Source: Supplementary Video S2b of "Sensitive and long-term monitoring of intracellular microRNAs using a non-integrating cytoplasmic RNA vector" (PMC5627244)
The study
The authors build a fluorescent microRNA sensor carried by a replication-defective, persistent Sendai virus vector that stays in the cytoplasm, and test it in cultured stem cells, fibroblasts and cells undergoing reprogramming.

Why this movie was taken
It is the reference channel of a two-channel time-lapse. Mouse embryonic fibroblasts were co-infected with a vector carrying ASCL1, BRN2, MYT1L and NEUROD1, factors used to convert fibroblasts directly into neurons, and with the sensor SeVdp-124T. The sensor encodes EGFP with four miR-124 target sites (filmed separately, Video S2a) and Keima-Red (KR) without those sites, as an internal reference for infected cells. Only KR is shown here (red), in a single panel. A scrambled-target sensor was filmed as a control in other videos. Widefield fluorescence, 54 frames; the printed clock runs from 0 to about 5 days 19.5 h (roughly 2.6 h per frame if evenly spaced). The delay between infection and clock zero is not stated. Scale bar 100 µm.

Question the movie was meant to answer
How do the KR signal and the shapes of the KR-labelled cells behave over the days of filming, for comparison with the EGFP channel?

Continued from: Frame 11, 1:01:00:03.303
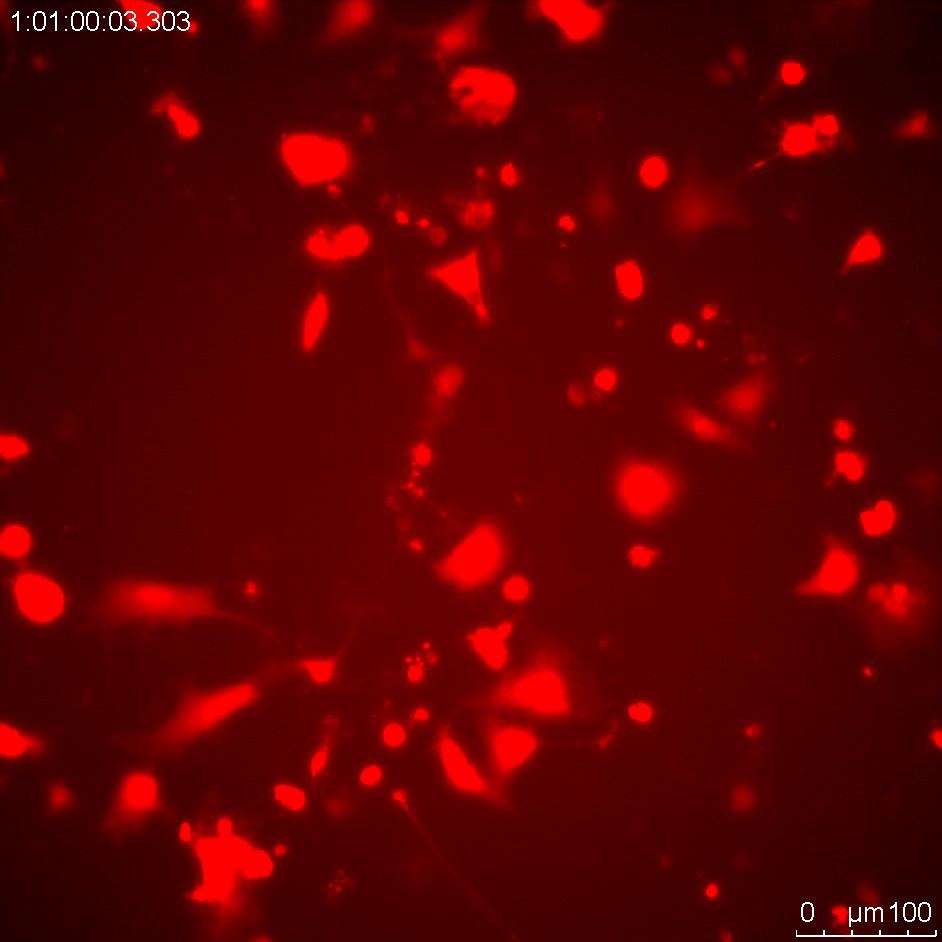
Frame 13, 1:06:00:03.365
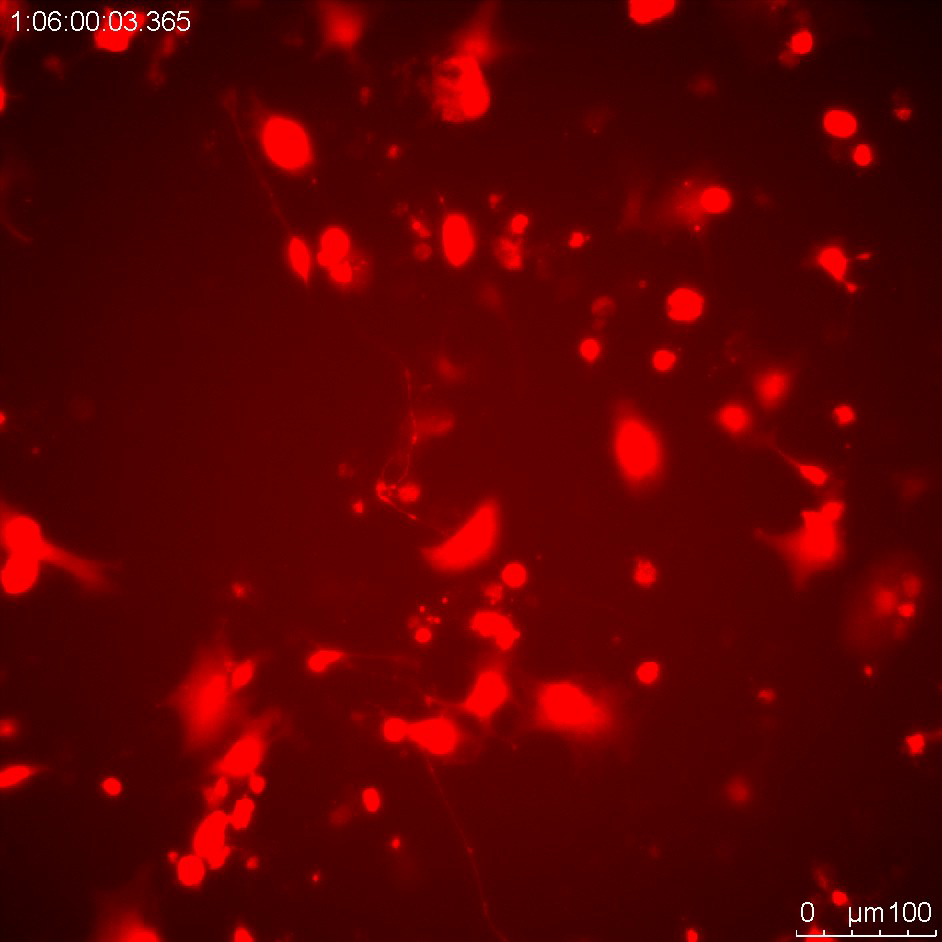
Several cells now hold thinner, longer processes, and some outlast the shape changes of their cell bodies. Left of the lower group, the small cell stays within about 10 µm of its place, drops the process on one side and ends with one of about 55 µm on the other. Its own movement cannot have drawn this out, so outgrowth at roughly 15 µm/h is plausible, although an existing thread could have swung round.

At upper left, a spindle drops a short tail and gains a strand of about 110 µm ahead of its body, which moved roughly 30 µm that way. That rules out a trailing tether; rapid growth or contact with a pre-existing fibre could explain it. The process from the lower edge first bends and brightens near its end, then straightens and stays against the bright cells of the lower group, as a growth cone does when it pauses on contact.

The central beaded strand reappears, looped, so its previous fading may have been partly a focus effect. KR persists in many cells, but labelled bodies have thinned from about 70 at clock zero to just over 50, so cells are being lost by death, detachment or migration. Many of those left remain round.

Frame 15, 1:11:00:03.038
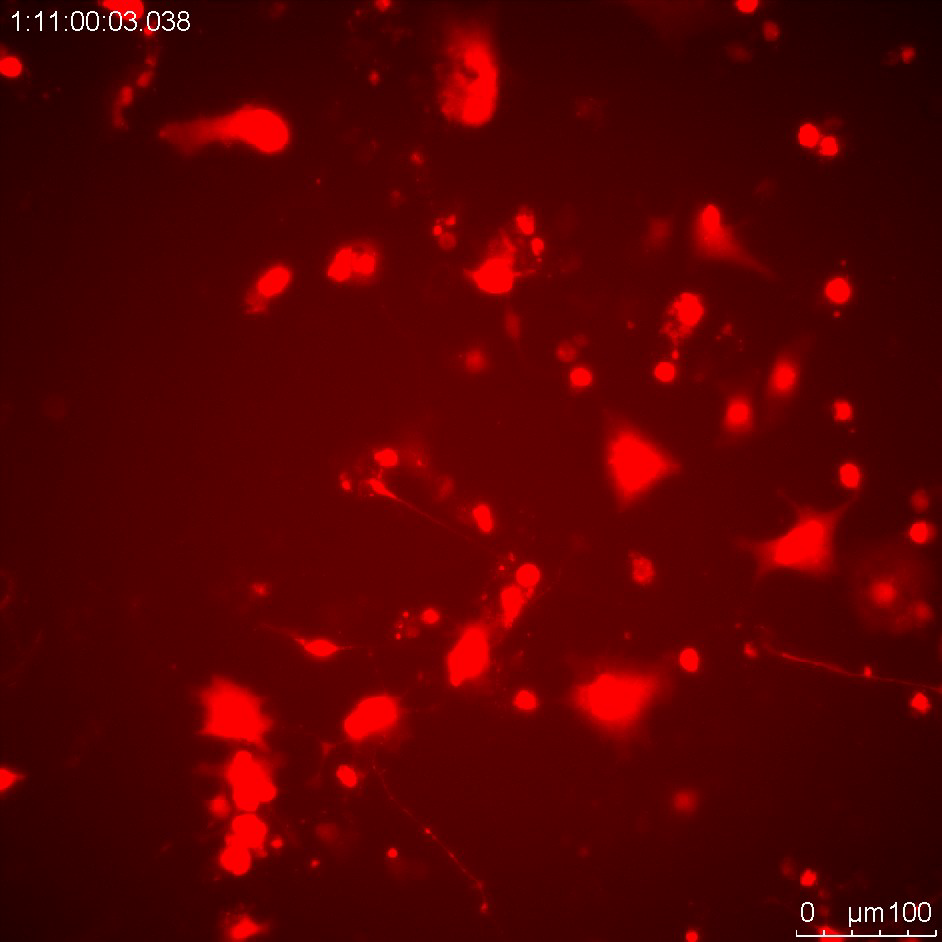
The clearest neurite candidates now outlast a fibroblast's usual protrusions, but they are still being rerouted. Left of the lower group, the small cell grows or reorients a process of about 60 µm on its opposite side, then becomes bipolar with thinner arms. Its body moves only 10-15 µm, so dragging cannot explain them. Above the centre, the looped strand is gone, and a tapered body bears a process of nearly 100 µm. A large crescent cell previously covered part of that path, so unmasking may account for some of the apparent growth.

The process from the lower edge splits into two short arms against a bright cell, then straightens and becomes beaded, which fits varicosities or early degeneration. At the right edge a new process advances about 120 µm into the field in 2.5 h, ending in a frayed, fan-like tip. A trace of it already lay at the edge, so the tip probably grew in at nearly 50 µm/h from a cell out of view, behaving like a growth cone. The upper-left 110 µm strand disappears, weakening that candidate.

Meanwhile, large cells still respread: one round cell at upper left extends a broad tail, and a central-right oval becomes three-cornered. KR persists across both kinds of shape, but the labelled bodies are fewer and mostly smaller than at clock zero.

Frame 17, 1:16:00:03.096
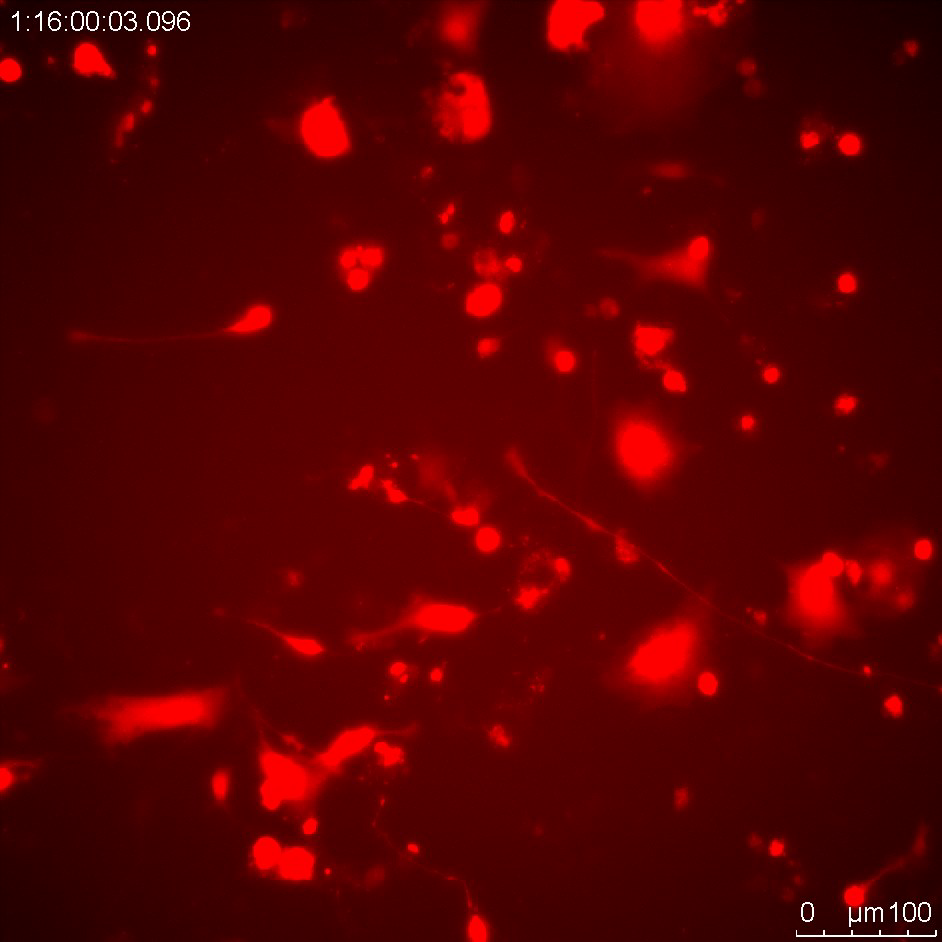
One process is now convincingly growing, the best-documented neurite yet. At the right, its flared, growth-cone-like tip advances about 85 µm and then 130 µm toward the centre, roughly 35 and 50 µm/h, while a bead on the shaft behind stays put. A strand merely drifting through the field would have carried that bead along. Its cell body lies out of view, and KR cannot confirm neuronal identity. At the lower edge, a small cell body comes into view on the older process there, probably its source; both may now be moving together.

At upper left, a small cell puts out a branched process of about 80 µm, then holds a single arm of about 130 µm; its body moves only some 30 µm and not away from the tip, so this is not a trailing tail. The small bipolar cell left of the lower group becomes one-sided, while the process above the centre shortens.

Larger cells still behave as fibroblasts: one leaves the lower group and elongates, while the broad-tailed cell rounds up. KR persists.

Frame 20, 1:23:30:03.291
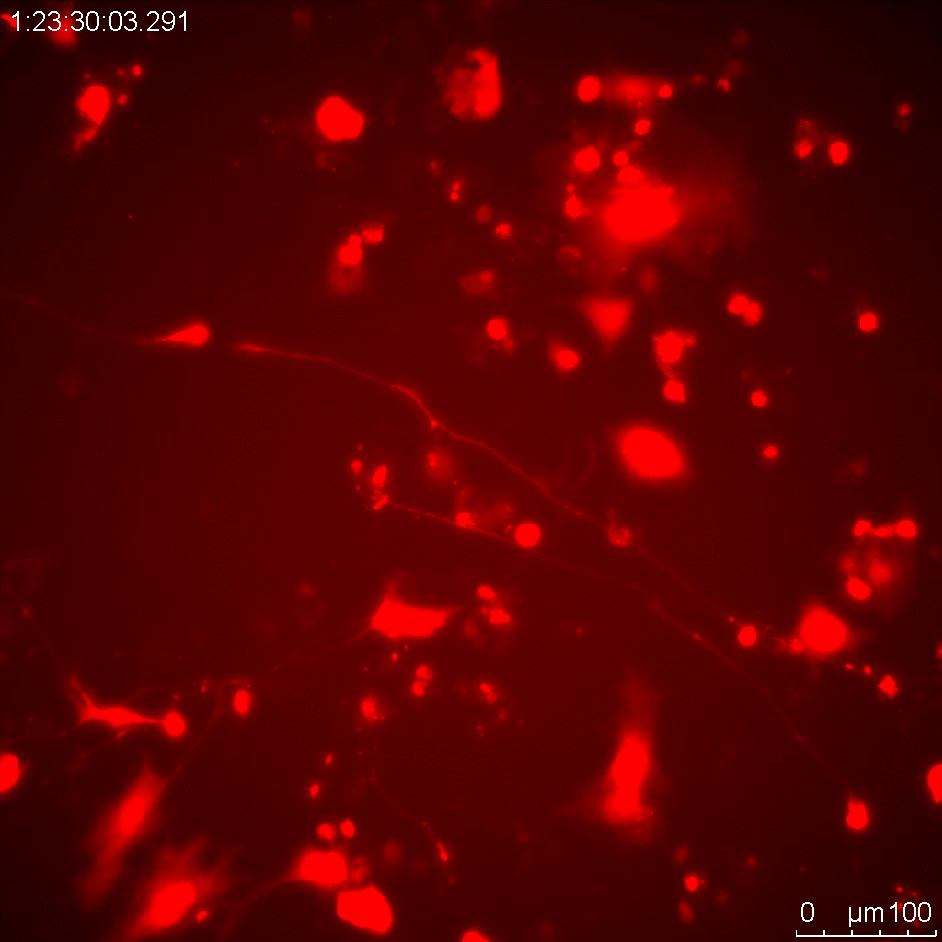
Several cells now behave as newly forming neurons would, extending axon-like processes that outlast single fibroblast protrusions. The long process from the right advances in bursts: its tip gains about 80 µm, pauses with a thicker end, then gains roughly 140 µm, reaching close to the upper-left cell. Growth cones in culture also alternate growth and pauses (PMC4061854), probably as microtubules follow newly anchored actin.

A second process has its cell body in view at lower right. A fork of about 45 µm lengthens to 100 µm and then at least 200 µm, while the body barely moves, so dragging cannot explain it. Farther on, it may have met an existing strand, making its true tip uncertain.

The upper-left cell's process leaves the field as its body shifts about 40 µm the same way, resembling translocation behind a leading process. At lower left, a spindle becomes multipolar with fine branches. Larger cells still spread like fibroblasts. KR persists but cannot prove neuronal identity.

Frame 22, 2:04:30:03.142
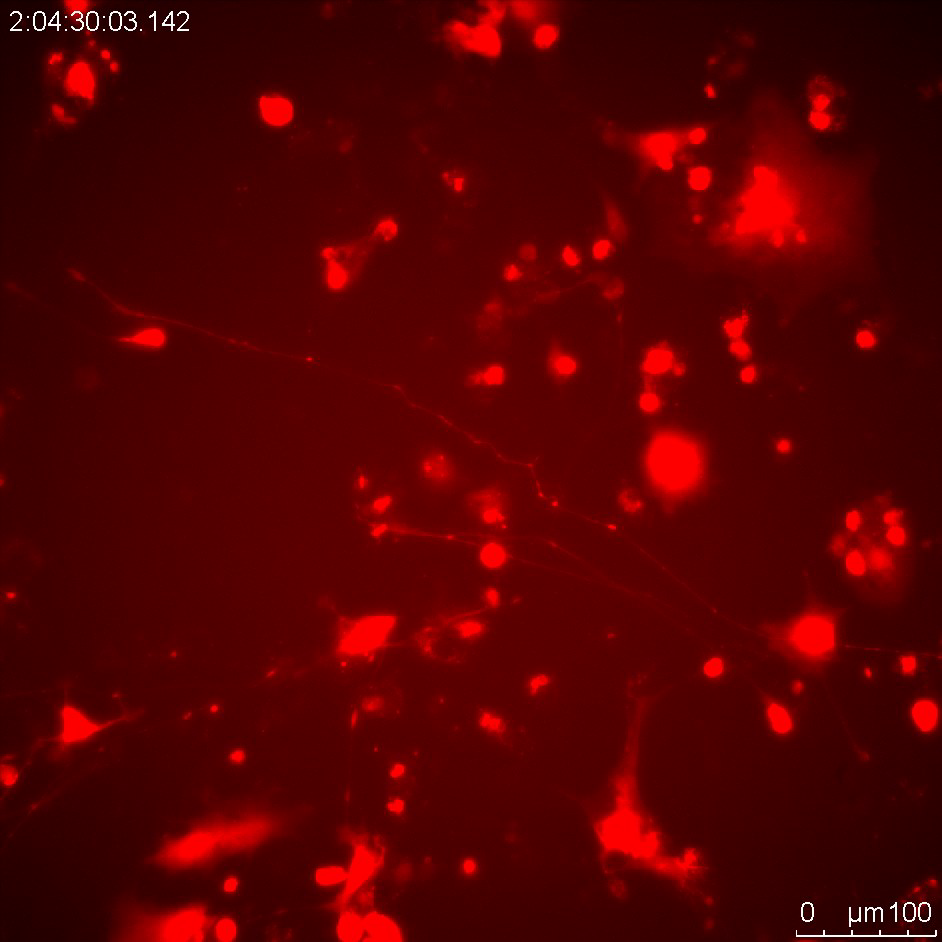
The longest process keeps behaving like a growing axon, while its neighbours still crawl as fibroblasts. Its tip gains about 100 µm, then only 30 µm, passing the small upper-left cell rather than stopping there, so any contact was not a stop signal. Midway, the shaft flares into a small web with a side branch of about 30 µm; within one frame this has mostly gone, leaving a kink and a thinner, beaded shaft. A failed collateral branch, or sideways tension, would fit.

At lower right, the cell with the long process seems to move about 80 µm along its path after staying almost still, probably pulled forward by an anchored process, as in migrating neurons; a neighbour changing places remains possible. The round cell above it now radiates several fine threads, so the longest process may start there rather than out of view, as I suggested earlier, or simply pass beneath it.

By contrast, the large flat cell at upper right migrates roughly 90 µm within a broad lamella. KR persists in both types.

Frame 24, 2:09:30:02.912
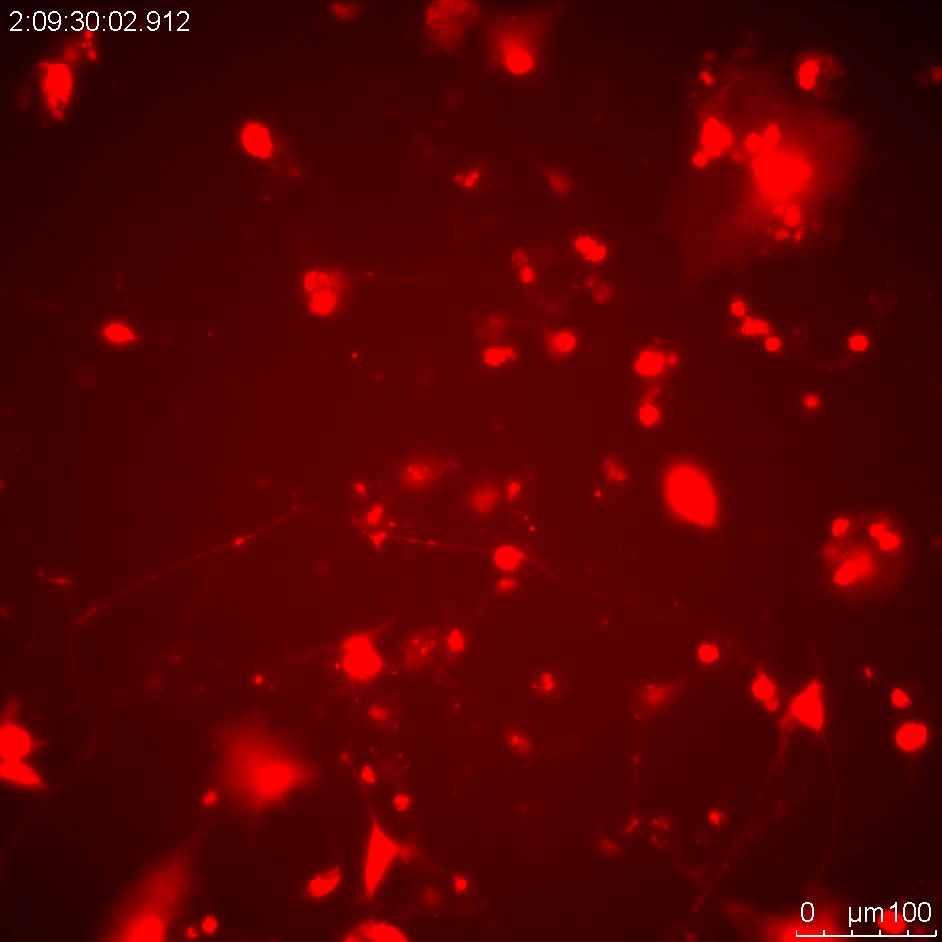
The longest axon-like process has degenerated, while its neighbour keeps growing. The continuous shaft first becomes a row of separate KR-filled beads along the same path, then almost all of them vanish within 5 h. Degenerating axons fragment this way when calcium-activated proteases cut their cytoskeleton, though I am guessing at that cause here. The thinning and beading I put down to a failed branch or tension were therefore probably early degeneration.

The round cell near its base survives, moving about 40 µm and becoming three-cornered, with thin processes over 100 µm long. Either this cell lost just one axon, or the axon came from out of view; the strand beyond it vanished too, favouring the latter.

The neighbouring process advances its hooked tip about 90 µm, then turns and gains roughly 145 µm more, so the loss is selective rather than culture-wide. Meanwhile, the large branched cell at lower right crawls about 70 µm and withdraws its thick arm, still acting like a fibroblast.

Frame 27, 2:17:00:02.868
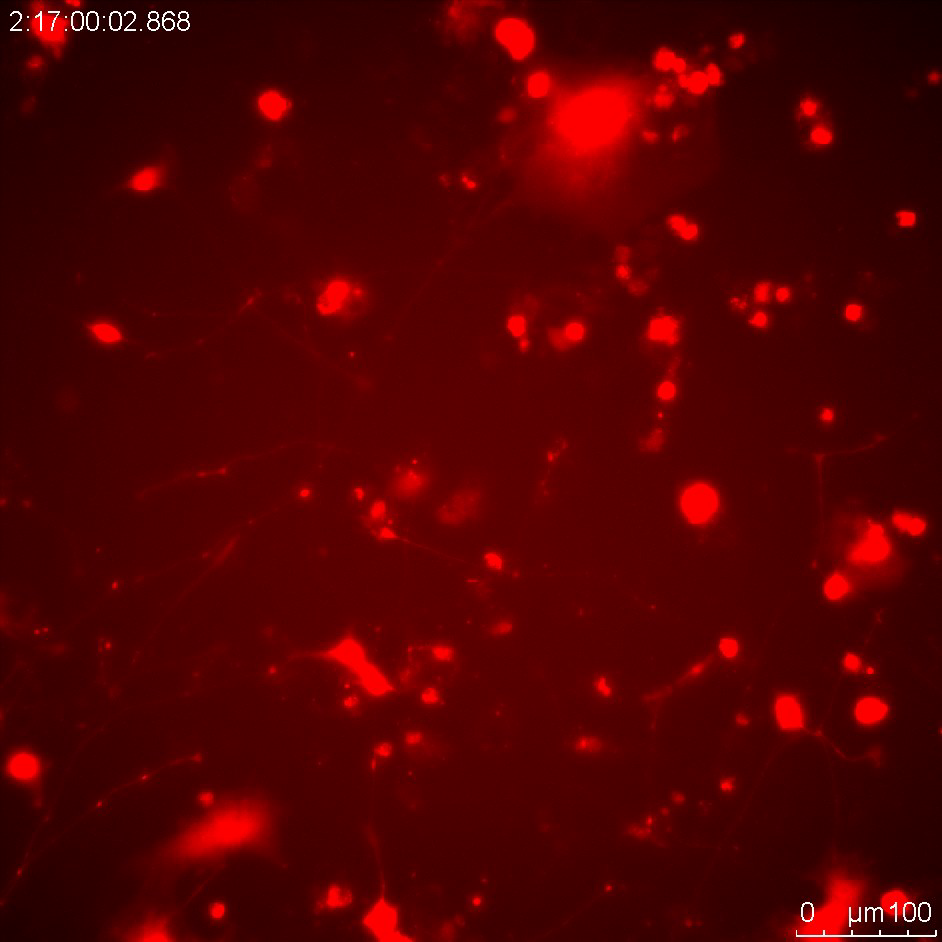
Neurite-like processes are now growing on several cells while others break up, so outgrowth and pruning run side by side. At upper left, a round cell sends an arm of about 75 µm toward the small oval cell. Its flared tip advances roughly 60 µm more to reach the oval cell, then holds there as two fine arms; the round cell's body shifts only about 15 µm, so this is growth, probably meeting the oval cell by contact. Above it, a newly visible cell with a process of about 130 µm extends that process well past the arm it crosses, and its body moves some 45 µm in the same direction, resembling neuronal translocation.

The long neighbouring process first branches near the left edge, then thins into faint segments and specks. My contrast with the degenerated axon was therefore premature, although retraction or rerouting could also explain this. At lower right, the three-cornered cell becomes oval yet keeps its fine processes, unlike the fibroblasts that withdrew theirs on rounding.

The large flat cell at upper right crawls about 140 µm within its broad lamella, still fibroblast-like. Other large bodies have become scarce. Both cell types retain KR, so it still cannot tell which have converted.

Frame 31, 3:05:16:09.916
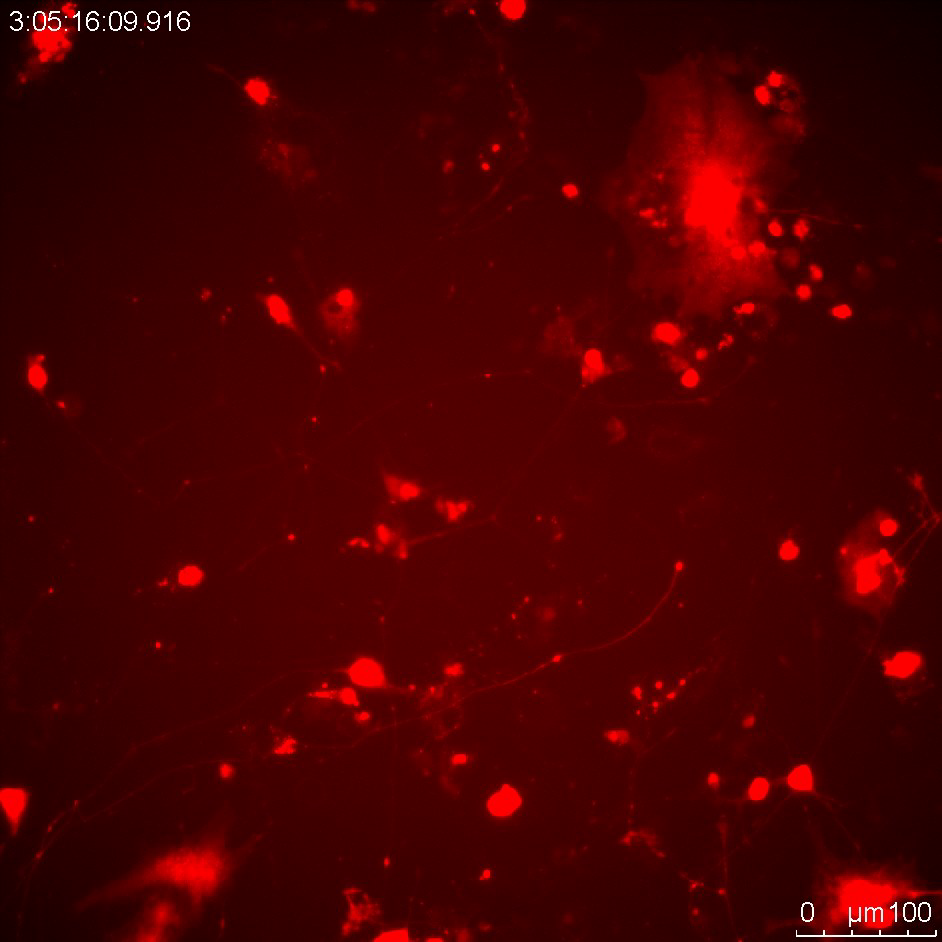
Axon-like outgrowth and neuron-like migration are now both clear. A process entering from the lower left advances about 90 µm over the first, longer recording gap, then roughly 120 and 130 µm in successive 2.5 h steps, before slowing to about 50 µm as it curves upward. It ends in a compact bulb, perhaps a pausing or collapsing growth cone. Its shaft can be followed past the bright cell below the centre, so that cell need not be its source.

At upper left, a small cell extends a process of about 140 µm, then its body follows the same path for about 100 µm in 5 h. This fits translocation behind an anchored leading process. The nearby oval cell moves away from the arm that had reached it, leaving separate beads along that path, so the contact did not last.

The large flat cell respreads and crawls about 100 µm, still fibroblast-like. A large round cell disappears during the longer gap, probably detached. KR persists in what remains, but the area it fills is now less than half that at clock zero as large bodies are lost, and miR-124 activity cannot be read here.

